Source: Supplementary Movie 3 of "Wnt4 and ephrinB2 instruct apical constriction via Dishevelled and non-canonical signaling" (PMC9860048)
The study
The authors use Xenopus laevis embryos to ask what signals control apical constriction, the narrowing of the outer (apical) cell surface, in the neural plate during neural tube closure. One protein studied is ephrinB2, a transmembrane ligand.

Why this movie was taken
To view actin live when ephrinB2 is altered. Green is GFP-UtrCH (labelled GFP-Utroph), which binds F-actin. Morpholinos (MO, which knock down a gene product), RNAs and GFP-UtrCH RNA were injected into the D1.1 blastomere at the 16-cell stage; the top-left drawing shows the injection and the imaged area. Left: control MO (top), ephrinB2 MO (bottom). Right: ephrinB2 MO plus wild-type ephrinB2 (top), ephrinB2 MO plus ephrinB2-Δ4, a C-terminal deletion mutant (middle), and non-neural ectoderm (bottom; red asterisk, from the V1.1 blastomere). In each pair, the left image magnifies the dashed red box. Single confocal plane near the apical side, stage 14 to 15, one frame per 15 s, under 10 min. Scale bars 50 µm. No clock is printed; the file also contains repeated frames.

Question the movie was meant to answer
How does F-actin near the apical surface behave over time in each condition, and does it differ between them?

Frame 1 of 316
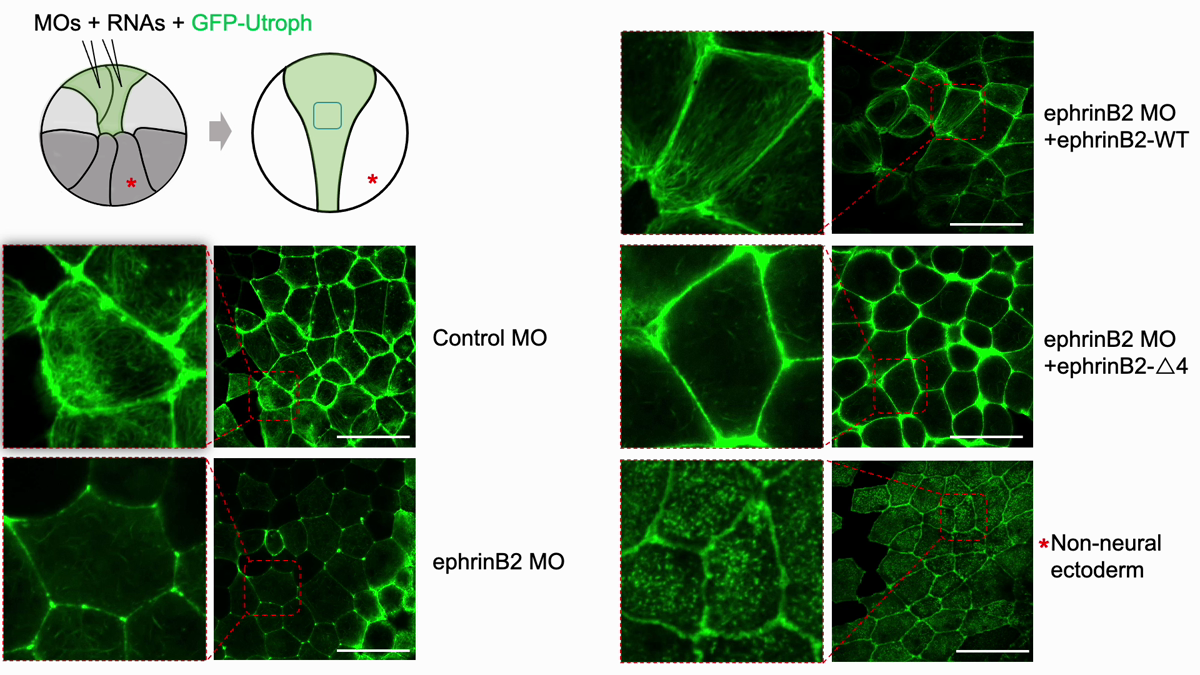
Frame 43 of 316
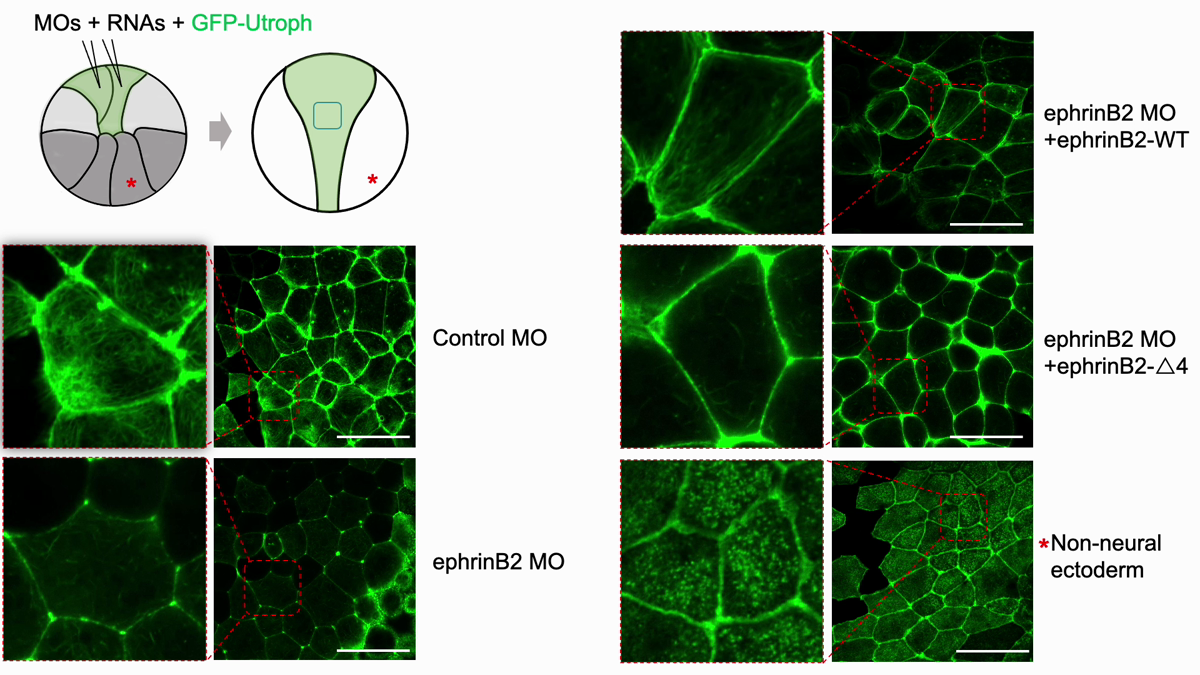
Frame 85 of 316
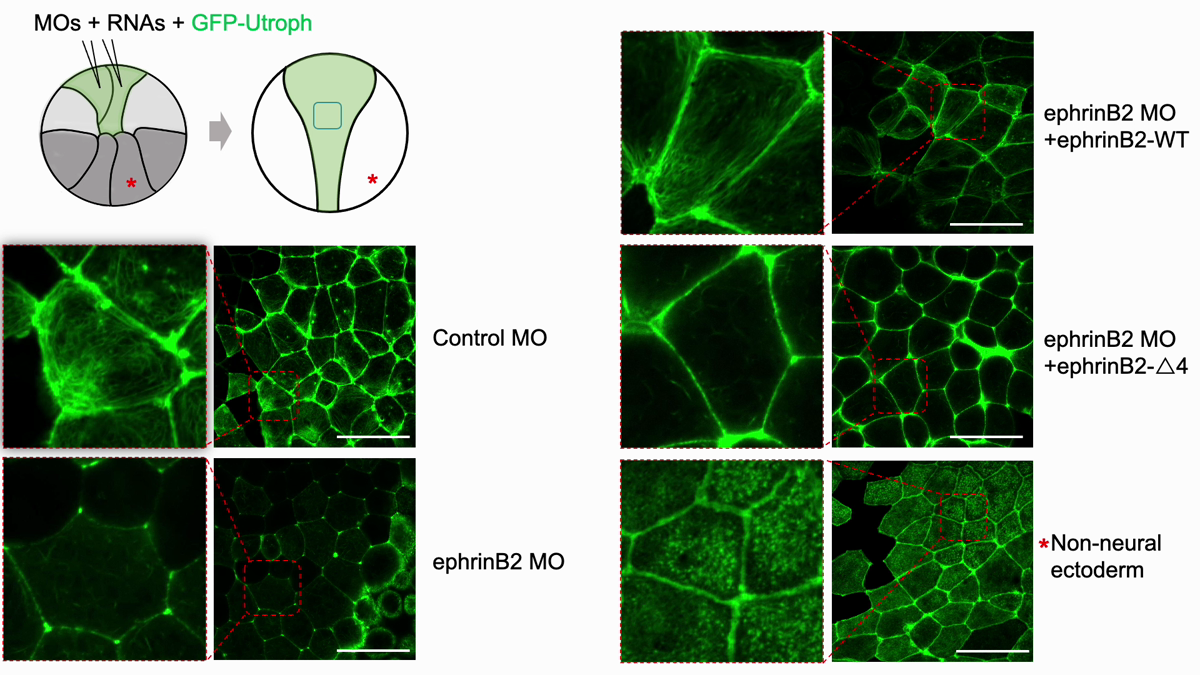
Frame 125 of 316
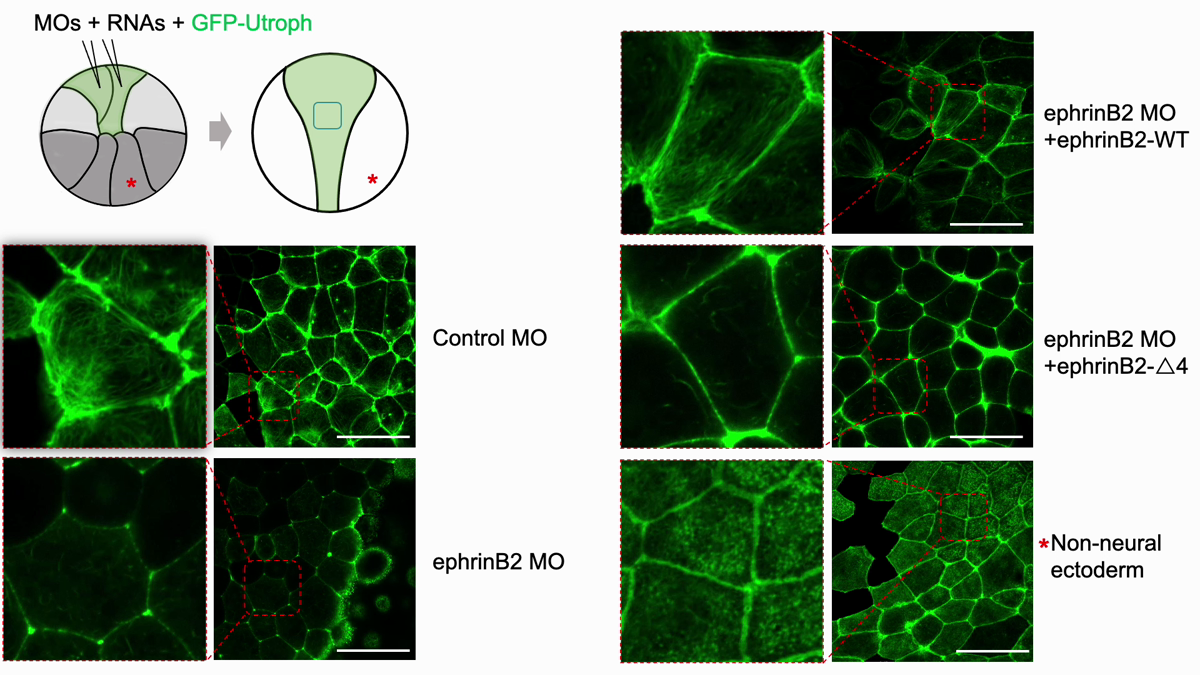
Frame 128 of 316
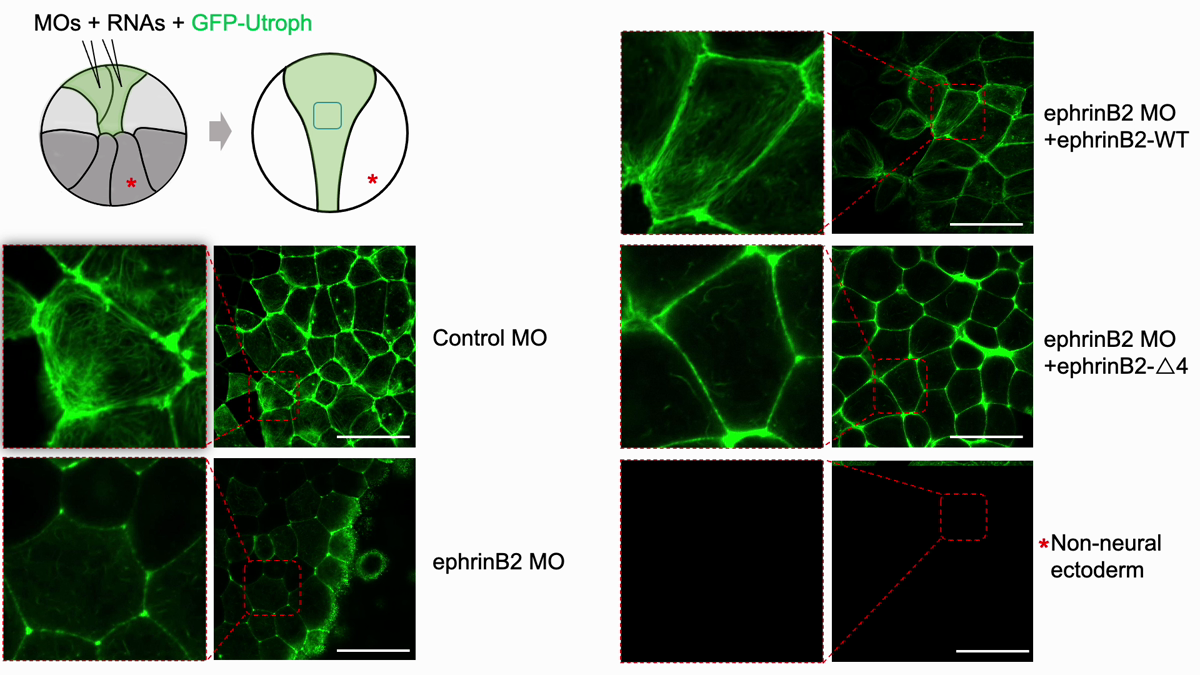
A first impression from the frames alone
The Δ4 junctional belt thins and cell outlines change from rounded to straight-sided within one recording. Seen: at the clip start many Δ4 cells have rounded inner outlines, thick junctional F-actin and wedge-shaped vertices. By frames 208-241 the junctions are thinner and straighter, and the cells look polygonal. The restart at frame 249 sets the two states side by side. My notes called this belt stable, which holds for the magnified vertices but not for belt thickness or outline across the field. Inference: wedges of actin at slack corners may be pulled out as junctional tension rises, or belt actin may be lost without a medial network to share the load. Depth drift through domed cells, with bleaching, is a strong alternative. Control and non-neural junctions also look thinner or straighter late in their clips, which favours a shared cause.

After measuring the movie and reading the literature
Cell edges look thinner because image dims
In one movie of frog neural plate cells carrying a shortened ephrinB2, the cell edges seem to thin and straighten over ten minutes, but about four fifths of this follows from the picture losing nearly half its brightness, leaving edges about 5% narrower, slightly smaller bright corners and no measurable straightening.

Neural plate cells lacking normal ephrinB2 and carrying the Δ4 mutant keep actin at their borders but little mesh across the apical face. The first reader saw this belt thin, and cells turn from rounded to straight-sided, within one recording, and suggested rising tension or loss of belt actin. Depth and tension cannot be tested here: there is no z-stack, membrane marker or ablation.

The impression is genuine. The clip is one pass of 40 time points, and frame 249 is the same image as frame 1. At a fixed grey level the bright area falls from 25% to 12%, lumen circularity falls in 12 of 15 cells, and bright corners shrink at 35 of 39 vertices.

But the panel loses 45% of its brightness, nearly evenly. All seven intensity classes drop by about 16% in the first 15 seconds, and all levels by about 40% after that. Interiors halve along with junctions. Scaling frame 1 by the same factor reproduces about four fifths of the lost bright area. Changing only the threshold on frame 1 straightens outlines as much as ten minutes do. With brightness matched, circularity does not change significantly at any of six thresholds, and junction curvature, which needs no threshold, is unchanged (30 of 51 straighter, p=0.36). The width and outline measures detect blur and artificial corner filling.

Some measurements go the other way. Matched corner wedges still shrink slightly (26 of 39 vertices, p=0.02), and width at half maximum falls about 5%. Leaving out one small face that closes during the clip hardly alters the residue. Small falls in width also occur in three other panels, and rises in two, so the residue is not shown to be specific to Δ4.

Bright area follows brightness in 12 of 14 panels of three actin movies, including control and wild-type rescue when brightness steps up. The exceptions are ephrinB2 MO, where bright cells enter, and Wnt4 rescue, which barely dims. No other panel of seven shows matched straightening.

Why the panel dims is inferred: bleaching, with focus or settling. The authors state that focus was hard to hold. Figs 2c and 3f show only stills. The nearest opened paper describes how bleaching obscures structure boundaries.

Verdict: appearance confirmed in one clip; mechanical and belt-loss readings not supported; mainly a brightness artefact, with a small unexplained residue.

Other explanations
1. Depth drift through domed cells: main cause of the look about 6%; contributor to dimming and to the residue about 50%. For: authors say focus was hard to hold [22, 23]; control and WT brightness steps up mid-clip [7]; one bar blurs [15]. Against: equal loss at all intensities [32]; curly medial filaments stay sharp [8]. No z-stack, so untestable here.
2. Rising tension pulls out slack corners: about 4%. For: slight matched wedge loss, 26 of 39, p=0.02. Against: junctions not straighter (30 of 51, p=0.36), circularity unchanged (p=0.17-0.80) [33]. No ablation.
3. Selective belt-actin loss: about 3%. For: FWHM -5%. Against: interior and belt both halve [9]; similar small FWHM falls occur in ΔPR, Wnt4 MO and Ror2-WT panels [19].
4. Local rearrangement around one closing face: real in the plane, but removing that block changes the explained share only from 79% to 82% [33]. Constriction and exit from the plane are not separated.
5. Splice: excluded; gradual in one pass apart from the first interval [3, 7].

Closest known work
Nearest opened: PMC7871415 (passages), a bleach-correction tool. Same: bleaching lowers signal with label density unchanged and makes structure boundaries hard to estimate, which is the mechanism here. Differs: a method paper, not junctions. Nothing new in kind is left.
PMC10733383 (opened, passages): apically constricted cells among expanded ones in Xenopus neural plate. Same: context for the one closing face. Differs: no Δ4, no 10-min belt change.
PMC6424563 (not opened; abstract): anillin and junction recoil in Xenopus; bears on tension, uses ablation.
PMC6291457 (not opened; abstract): near-constant junction straightness in Drosophila amnioserosa.

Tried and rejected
My first draft put most of the residue at one closing face; excluding it changed little [33], so that claim is withdrawn. FWHM script failed once [10]; 0.25-px sampling was quantised (apparent -10%) [11] and replaced by 0.1-px sampling (-5%) [19, 21]. Global lumen matching failed [11]; replaced by tracked cells [15, 33]. WT and MO cell-shape summaries in a check cover short or unstable stretches and were not used as outline evidence. Block displacements of 2-8 px in x are mainly field drift [7, 20].

